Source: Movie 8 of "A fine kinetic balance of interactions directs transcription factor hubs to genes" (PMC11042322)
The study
The authors use light-sheet imaging of living Drosophila embryos, single-molecule tracking and genomics to study how the transcription factor Zelda is distributed in nuclei and reaches its target genes. They compare wild-type Zelda (ZLD) with mutants, including ZF5, a mutation in the fifth zinc finger, within the DNA-binding domain.

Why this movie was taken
It shows Zelda carrying a different fluorescent tag, sfGFP, where most of the volumetric movies use mNeonGreen. Green is the sfGFP-Zelda fusion, tagged at its N-terminus at the endogenous locus. The genotype is not certain: the caption heading says sfGFP-ZLD but its text says sfGFP-ZF5; only an sfGFP-ZLD line is listed in the paper. The embryo is in nuclear cycle 14. One panel, one colour: a 3D perspective rendering of a lattice light-sheet volume, with the volume outlined by a box. The printed clock runs from 0:00:00 to 0:20:59.6 (about 4.7 s per frame if evenly sampled). Scale bar 5 µm.

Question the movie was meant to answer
How is sfGFP-tagged Zelda distributed within nuclei during nuclear cycle 14, and does that distribution change over time?

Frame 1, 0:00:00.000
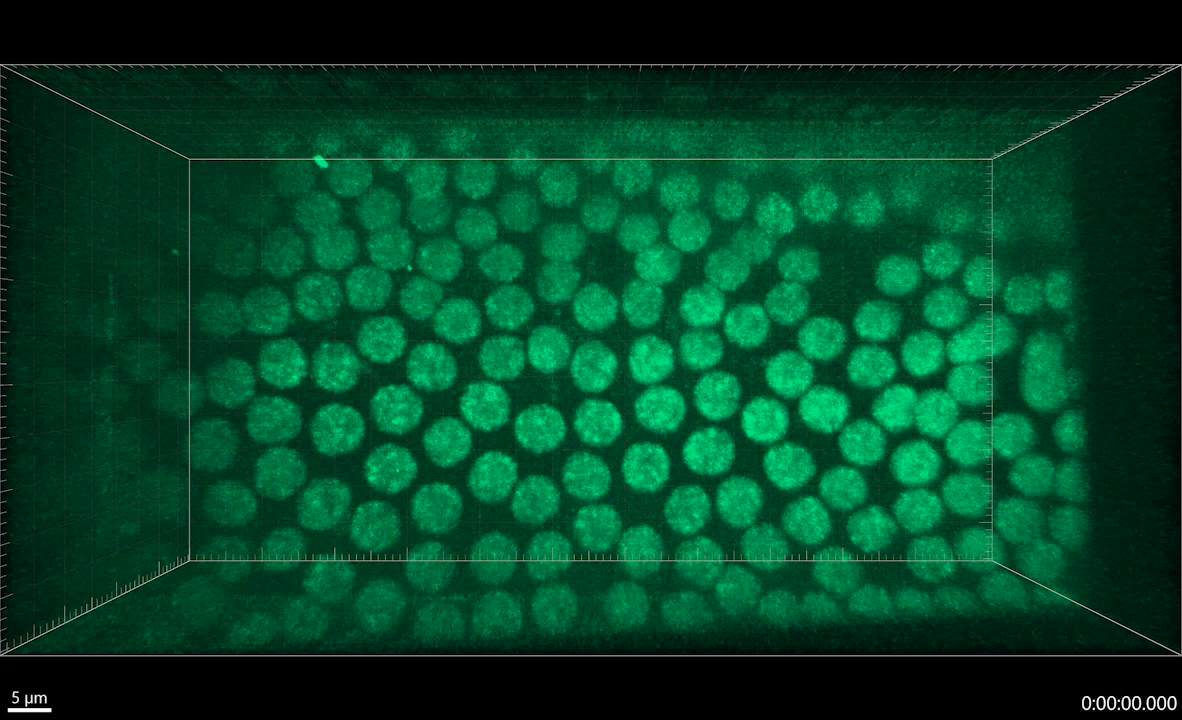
This is the surface of a Drosophila embryo in nuclear cycle 14, where thousands of nuclei lie in a single layer under the plasma membrane. In this cycle the embryo normally pauses its rapid divisions, builds membranes between the nuclei, and switches on its own genome in the major wave of zygotic activation. Zelda, supplied maternally, is a pioneer factor: its C-terminal zinc fingers recognise CAGGTAG-like motifs, and it helps open chromatin at early enhancers. In other live-imaging work it gathers in small, short-lived hubs. The movie asks whether sfGFP-tagged Zelda shows such uneven distribution, and whether it changes with time.

The nuclei are in interphase: each is round, roughly 6 µm across and well separated, with sfGFP-Zelda concentrated inside and the surrounding cytoplasm dim, so import is established. Within nuclei Zelda is mottled, with many fine brighter patches and darker gaps but no single dominant focus. That fits Zelda concentrating in many chromatin regions, though excluded compartments such as the nucleolus could also create gaps. If this were the ZF5 mutant, impaired DNA binding might smooth the pattern; texture alone cannot settle the genotype. Dimmer nuclei toward the volume's edges probably reflect depth and illumination, not less Zelda.

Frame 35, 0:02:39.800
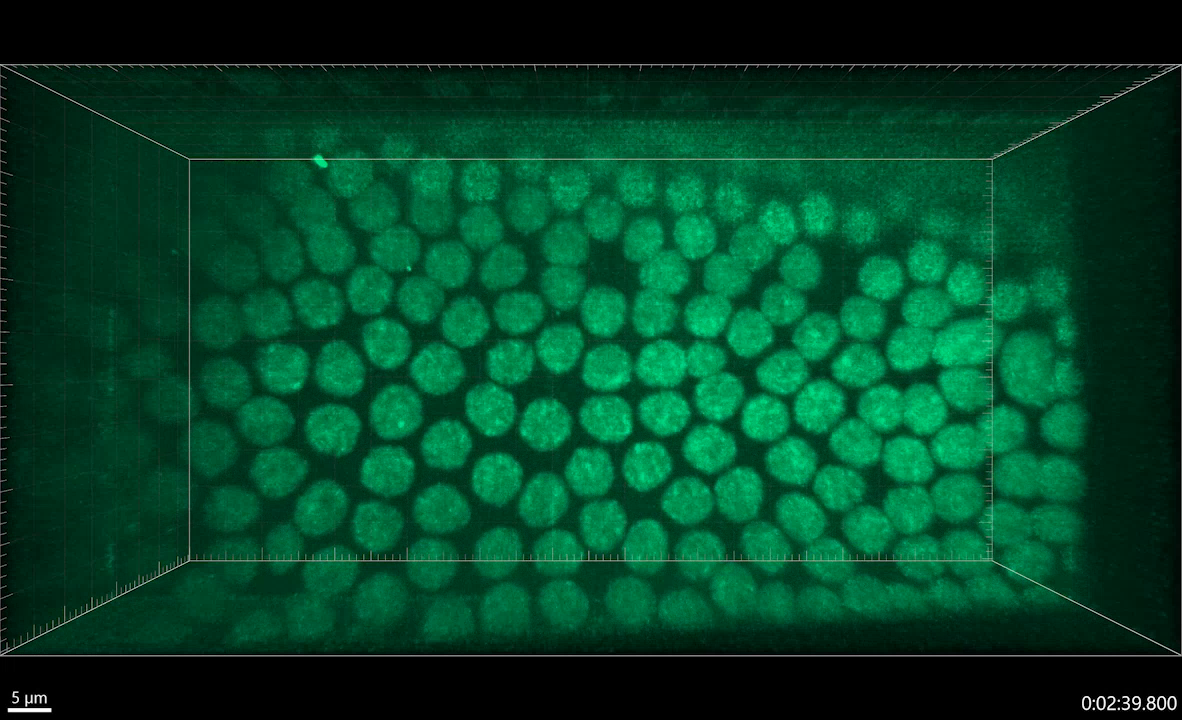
The nuclei stay in interphase and keep sfGFP-Zelda inside, while the layer closes up around the middle. Nuclei at the crowded end move inward by about 1.2 µm, central ones move about 0.5–0.8 µm toward them, and those at the far end move less, so gaps narrow. No nucleus divides. This is probably slow flow of the shared cortical cytoplasm. Most nuclei are still nearly round, but more are oval than at the start, and away from the centre their long axes begin to point outward from it. That would appear if nuclei start to lengthen along the apical–basal axis, as in other work on cycle 14, and are seen end-on in the middle but obliquely elsewhere; tilting or cytoskeletal pushing could contribute.

One central nucleus, already smaller than its neighbours at the start, does not grow with them and is now pressed between two of them. Zelda remains mottled, though somewhat smoother, and the patches vary between moments, which fits short-lived hubs; nuclear rotation or noise would look similar. Near the crowded end, an oversized body about twice the area of a normal nucleus broadens and becomes rounder; it may come from a failed division, or be overlapping nuclei.

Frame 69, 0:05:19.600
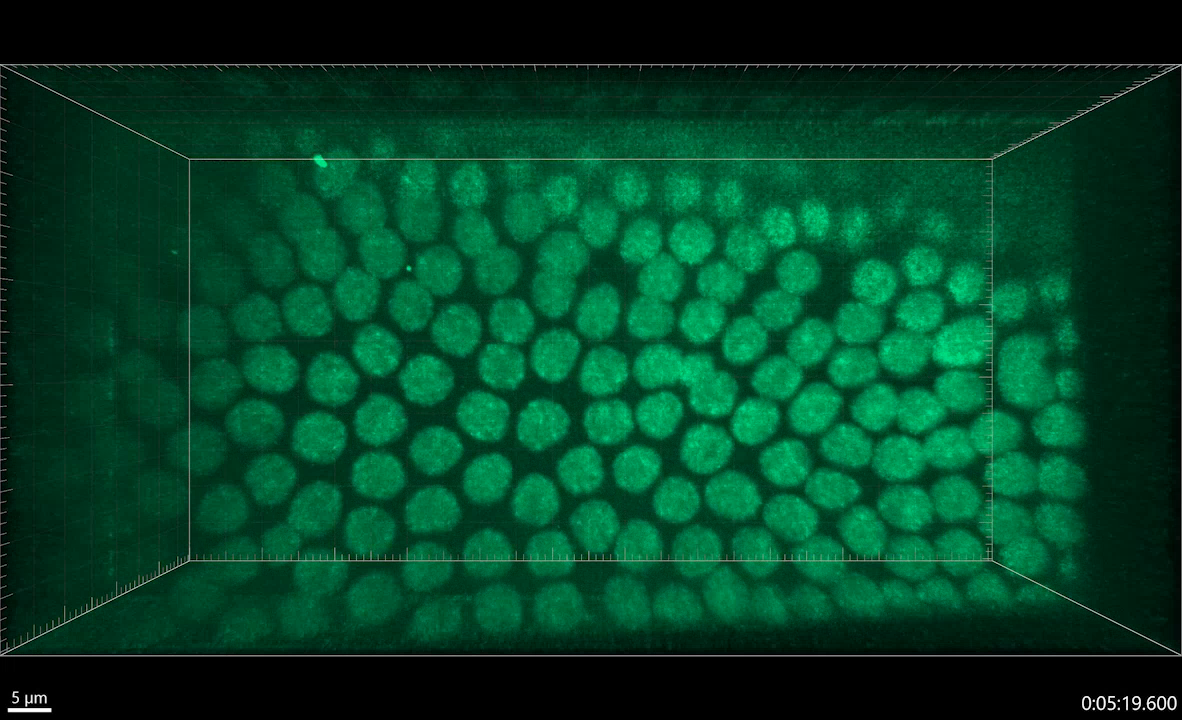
Zelda stays imported and the nuclei remain in interphase, while most of the layer now moves one way. Nuclei at the far end shift about 1.2 µm away from the crowded end that holds the oversized body, central ones about 0.8 µm, and those near that end about 0.6 µm. Because neighbours move gradually together but unequally, this is probably flow of the shared cortical cytoplasm, though whole-embryo drift or rotation could contribute. Ovals are commoner and point outward from the centre of the field, which strengthens the idea that nuclei are lengthening along the apical–basal axis.

The small central nucleus goes on shrinking, to roughly two-thirds of its starting area, and its outline merges with the two neighbours that press on it. Its Zelda signal stays close to theirs, so it is getting smaller without losing import. It may be sliding under them, or failing.

Within the other nuclei, Zelda's broad mottling has softened by about a fifth, but small bright puncta still appear at changing positions. This fits brief binding-rich hubs over a large, mobile nucleoplasmic pool, although image encoding, bleaching or focus could also soften the pattern. Nuclear signal is about 13% lower than at the start, without a rise in the cytoplasm. The oversized body gains an indented side; a lobed polyploid nucleus or overlapping nuclei remain possible.

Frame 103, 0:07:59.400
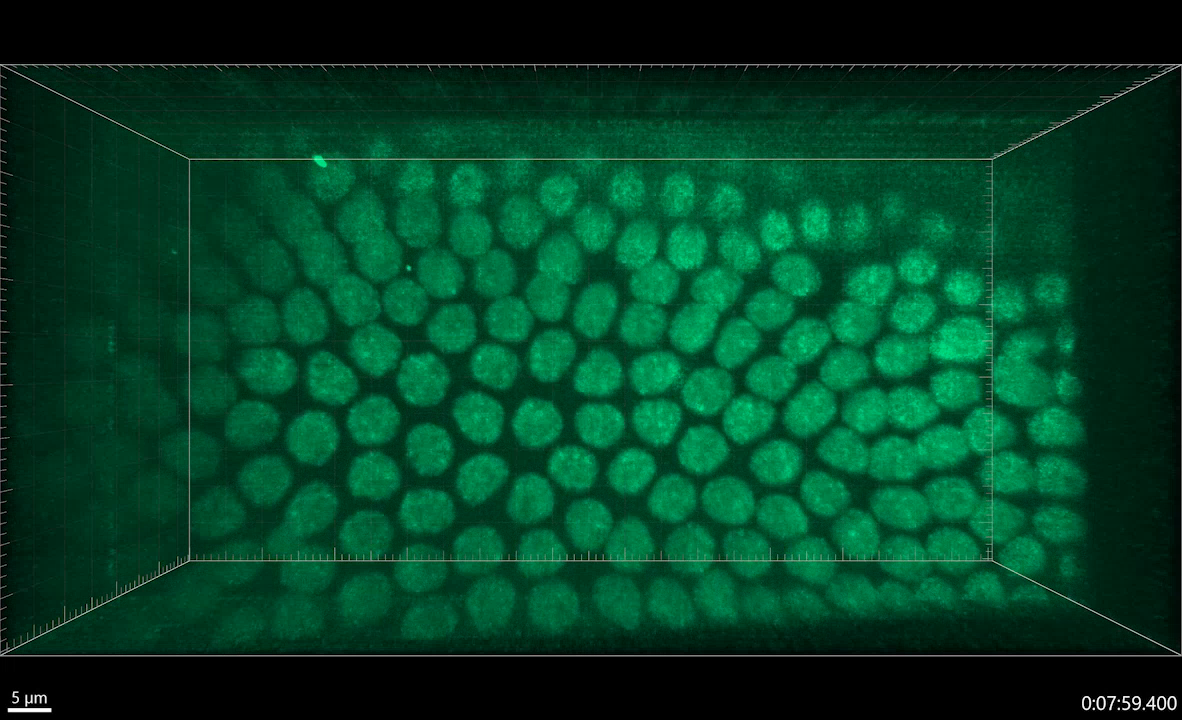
The shrinking nucleus between two central neighbours condenses and disappears, and it is probably leaving the surface layer. At first it bridges its neighbours as a diffuse patch; by about 7 min it is compact and brighter than they are, and by 8 min only faint traces remain beside two separate nuclei. In other work, isolated nuclei are expelled from the cortical layer during the syncytial blastoderm and cellularization and descend into the yolk, so they never join the epithelium [PMC13197460]. The brightening could be Zelda concentrated as the nucleus compacts, or overlap along the line of sight. Degradation in place or loss of its Zelda remains possible, and neither damage nor depth is reported here.

The remaining nuclei stay in interphase with Zelda imported, drifting mostly 0.5–0.8 µm, slower than before at the far end. Oval nuclei become commoner, with long axes pointing outward from the centre, as expected for apical–basal lengthening. Zelda still forms small puncta, now distinct in many nuclei, which fits fluctuating hubs; total nuclear signal is about a fifth below the start. The oversized body changes outline again, with a notch now separating an upper lobe or a neighbouring nucleus.

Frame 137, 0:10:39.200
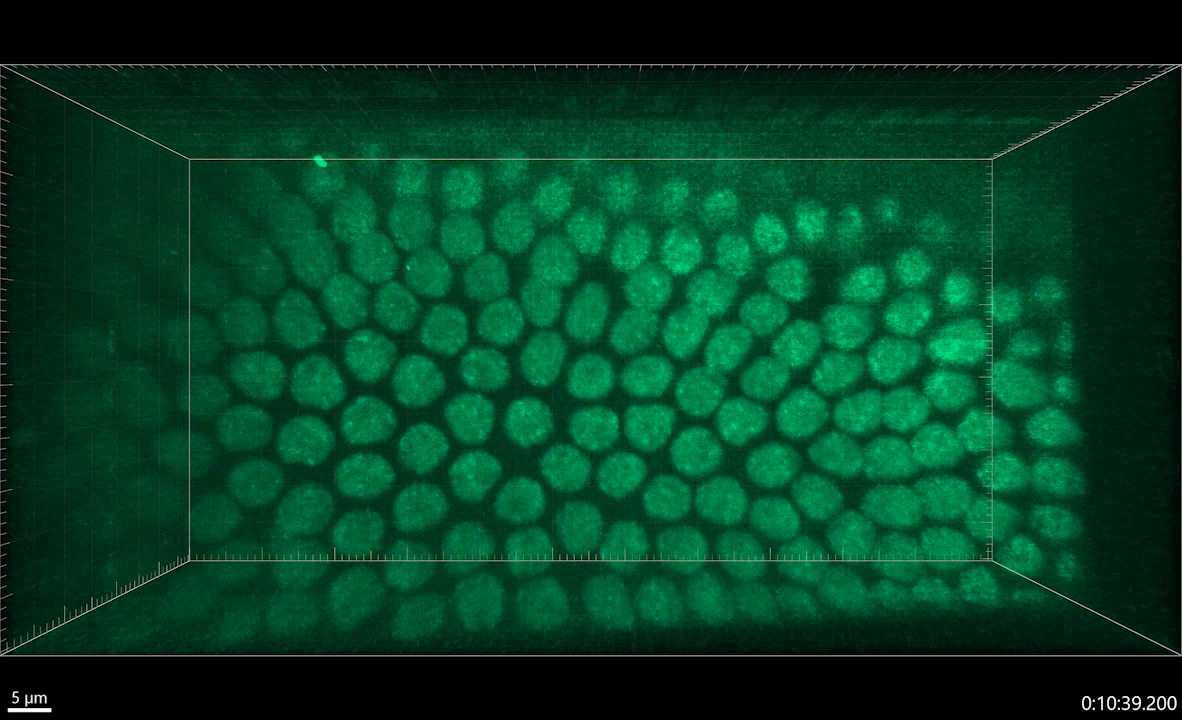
The nuclei hold in interphase: none divides, the nuclear envelopes keep retaining sfGFP-Zelda, and no further nucleus clearly leaves the layer. The long pause fits cycle 14, when the embryo has time to transcribe longer genes and enclose each nucleus in a cell. Most nuclei creep about 0.8–0.9 µm away from the crowded end, and those at that end about half as much, while largely keeping their neighbours, so slow cortical flow or whole-embryo drift explains this better than individual movement. Off-centre nuclei keep their outward-pointing oval shape, so apical–basal lengthening appears to be holding rather than reversing.

Zelda keeps its two-part distribution, a broad nucleoplasmic pool with several small puncta, which are sharp in some nuclei and faint in others and change from moment to moment. No trend toward fewer, larger foci appears. This fits hubs that form and dissolve. Total nuclear signal is not constant, however: it is now about 28% below the start, and the cytoplasm has not gained it, so export is an unlikely cause. Bleaching, falling Zelda levels or dilution in growing nuclei could each contribute.

Beside the oversized body, the upper lobe now looks dimmer and more separate, favouring an overlapping neighbour over a lobed nucleus.

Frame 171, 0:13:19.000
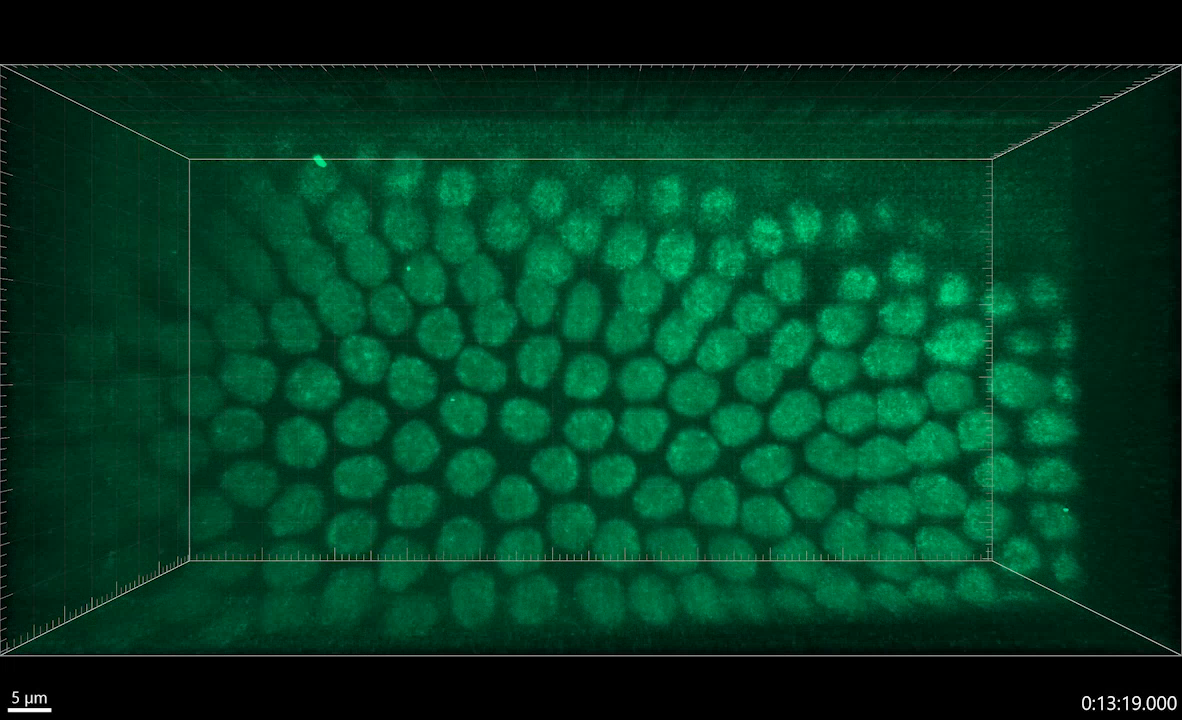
The embryo remains in the cycle 14 interphase: no nucleus divides or clearly leaves the layer, and sfGFP-Zelda stays concentrated inside the nuclei. The nuclei are changing shape together. Off-centre ones are oval with long axes pointing strongly outward from the middle of the field, while central ones, seen end-on, look slightly narrower than at the start. Nuclei lengthening along the apical–basal axis would give this pattern, and in other work they do so as cellularization proceeds; depth was not measured. Most creep another 0.7–0.8 µm away from the crowded end and several near it stay pressed in rows, which continues the slow cortical flow or drift.

Zelda still forms fine puncta over a broad pool. One central nucleus shows a conspicuous focus near 12 min that lasts about 15–20 s over consecutive volumes, which fits a short-lived hub; a lone noise spike is unlikely, but a passing particle could look the same. Not every bright point is a hub: one pinpoint held its place while the nucleus beside it moved, so it probably lies outside that nucleus. The puncta neither coarsen nor spread steadily. Nuclear signal is now about a third below the start, which still cannot separate bleaching from Zelda loss.

Beside the crowded end, the oversized body has come apart into a large nucleus and a smaller, dimmer one, so at least part of it was overlap.

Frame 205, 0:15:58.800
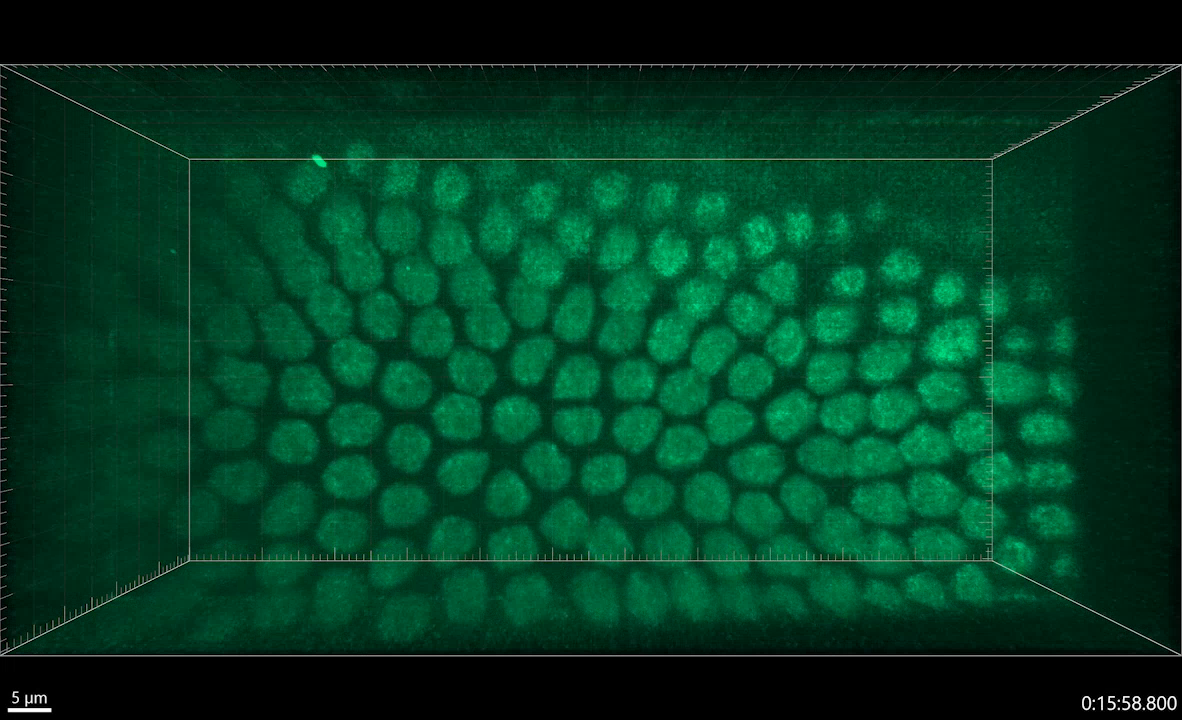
The embryo is still in cycle 14 interphase, with no nucleus dividing or clearly leaving the layer and sfGFP-Zelda held inside the nuclei. Most nuclei creep another 0.9 µm or so away from the crowded end, while those nearest that end move only about 0.5 µm. This gradient argues against pure sideways drift of the embryo and supports slow cortical flow, although slight rotation could also produce it.

About half the nuclei are now clearly oval, still pointing outward from the centre of the field, and central nuclei keep narrowing, which fits continued apical–basal lengthening. Several central nuclei also become more angular, with flattened sides facing a neighbour or a tapered corner, and some change outline within about half a minute. That part does not fit lengthening alone: microtubules and the crowded cytoplasm are probably pushing the envelopes, though no membrane is labelled, so contact with cellularization furrows cannot be tested.

Zelda remains a broad pool with fine, changing puncta. Central nuclei look fairly smooth, while those toward the crowded end are grainier, but that contrast may reflect depth and signal rather than different binding. The pattern shows no lasting change, while total nuclear signal has fallen to a little under two-thirds of its starting value.

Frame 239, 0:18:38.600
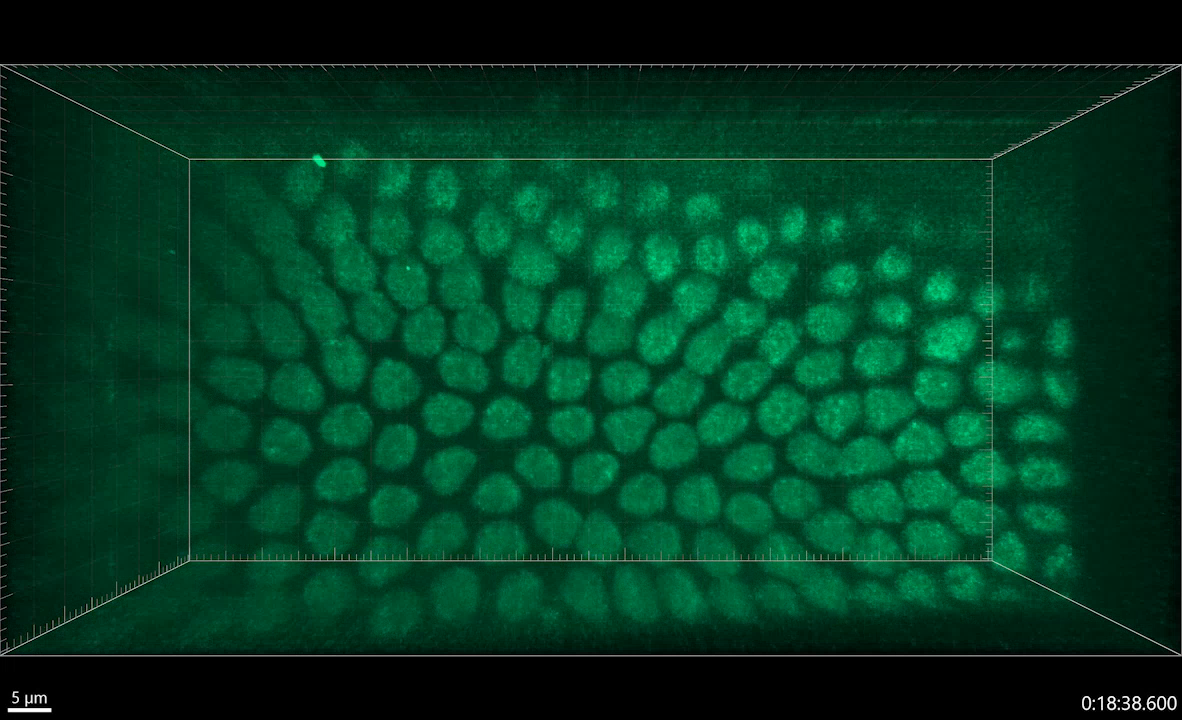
The nuclei remain in cycle 14 interphase with sfGFP-Zelda inside; none divides or clearly leaves the layer. Most move another 0.8–1.1 µm or so away from the crowded end, and those nearest it about 0.7 µm. The gradient is weaker than before, so whole-embryo drift may contribute more alongside cortical flow. Off-centre nuclei keep their outward-pointing oval shape and central ones narrow slightly further, so apical–basal lengthening probably continues. Some angular central nuclei round up while others develop corners, which favours brief cytoskeletal pushes over lasting confinement by new membranes.

Zelda still forms changing puncta over a broad pool, clear at some moments and faint at others. A few nuclei toward one flank show a Zelda-poor centre with a brighter, grainy rim, possibly the nucleolus excluding Zelda, although optical position could matter. A faint speckled cluster appears beside one central nucleus from about 17 min and stays with it. It could be a small nuclear bleb or an autofluorescent cytoplasmic particle. Zelda's pattern shows no lasting change, and its total nuclear signal is about 40% below the start, falling more slowly than in the first minutes.

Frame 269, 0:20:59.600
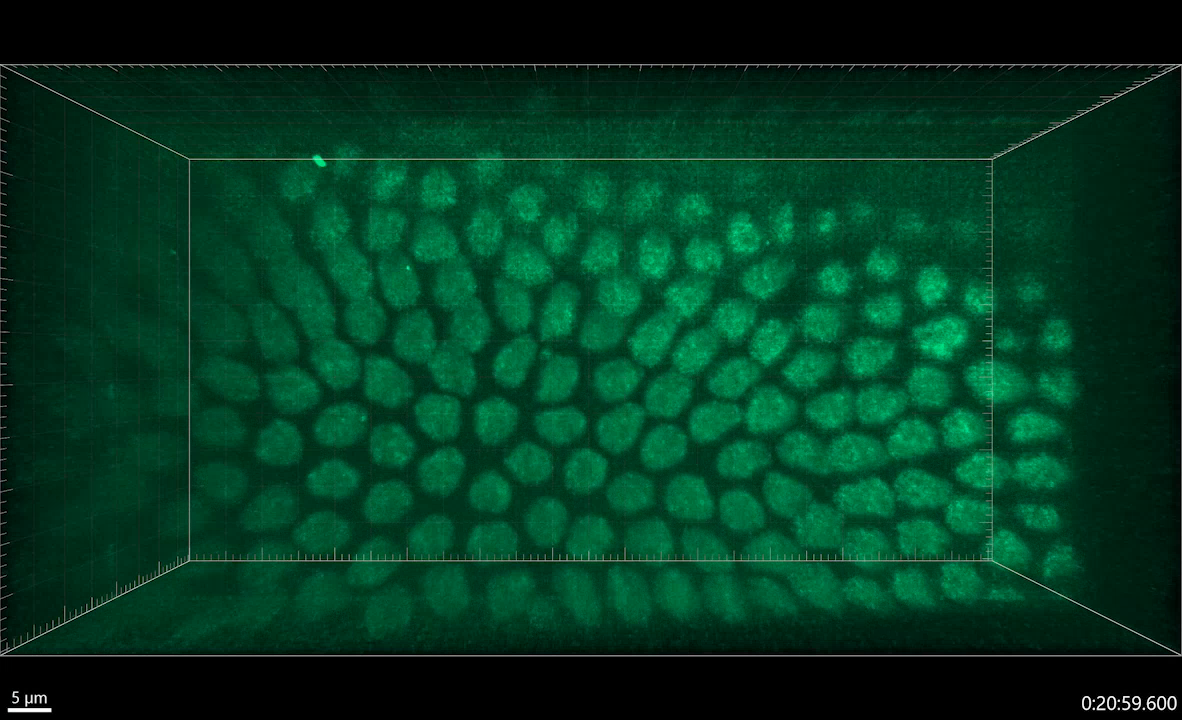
The embryo ends the movie still in cycle 14 interphase, with sfGFP-Zelda imported and no nucleus dividing or clearly leaving the layer. Most nuclei move about another 1 µm away from the crowded end, while those at that end move a little over half as much, so cortical flow plus some embryo drift or rotation remains the likeliest explanation.

Central nuclei have narrowed by nearly a fifth in cross-section since the start, and more than half of all nuclei are oval, pointing outward from the middle of the field. Together these fit a layer becoming columnar, with nuclei lengthening along the apical–basal axis as cells form; no membrane marker confirms it. Envelopes also deform locally: one nucleus carries a side indentation for about a minute before it shallows, as expected if cytoskeletal forces push there. Pairs near the crowded end touch without clearly fusing. The bright enlarged body there, next to the one that came apart earlier, becomes notched and streaked inside, so overlap or abnormal chromatin remains possible. The speckled cluster is now a small spot in the gap between two nuclei, which weakens my bleb idea.

Zelda stays as a broad pool with fine, changing puncta. Over 21 minutes its nuclear signal falls by about 40%, without gain in the cytoplasm, so bleaching, dilution or Zelda loss could explain it, but there is no lasting coarsening or dispersal. Brief hubs with steady turnover would fit, but this movie resolves neither individual binding events nor the genotype.

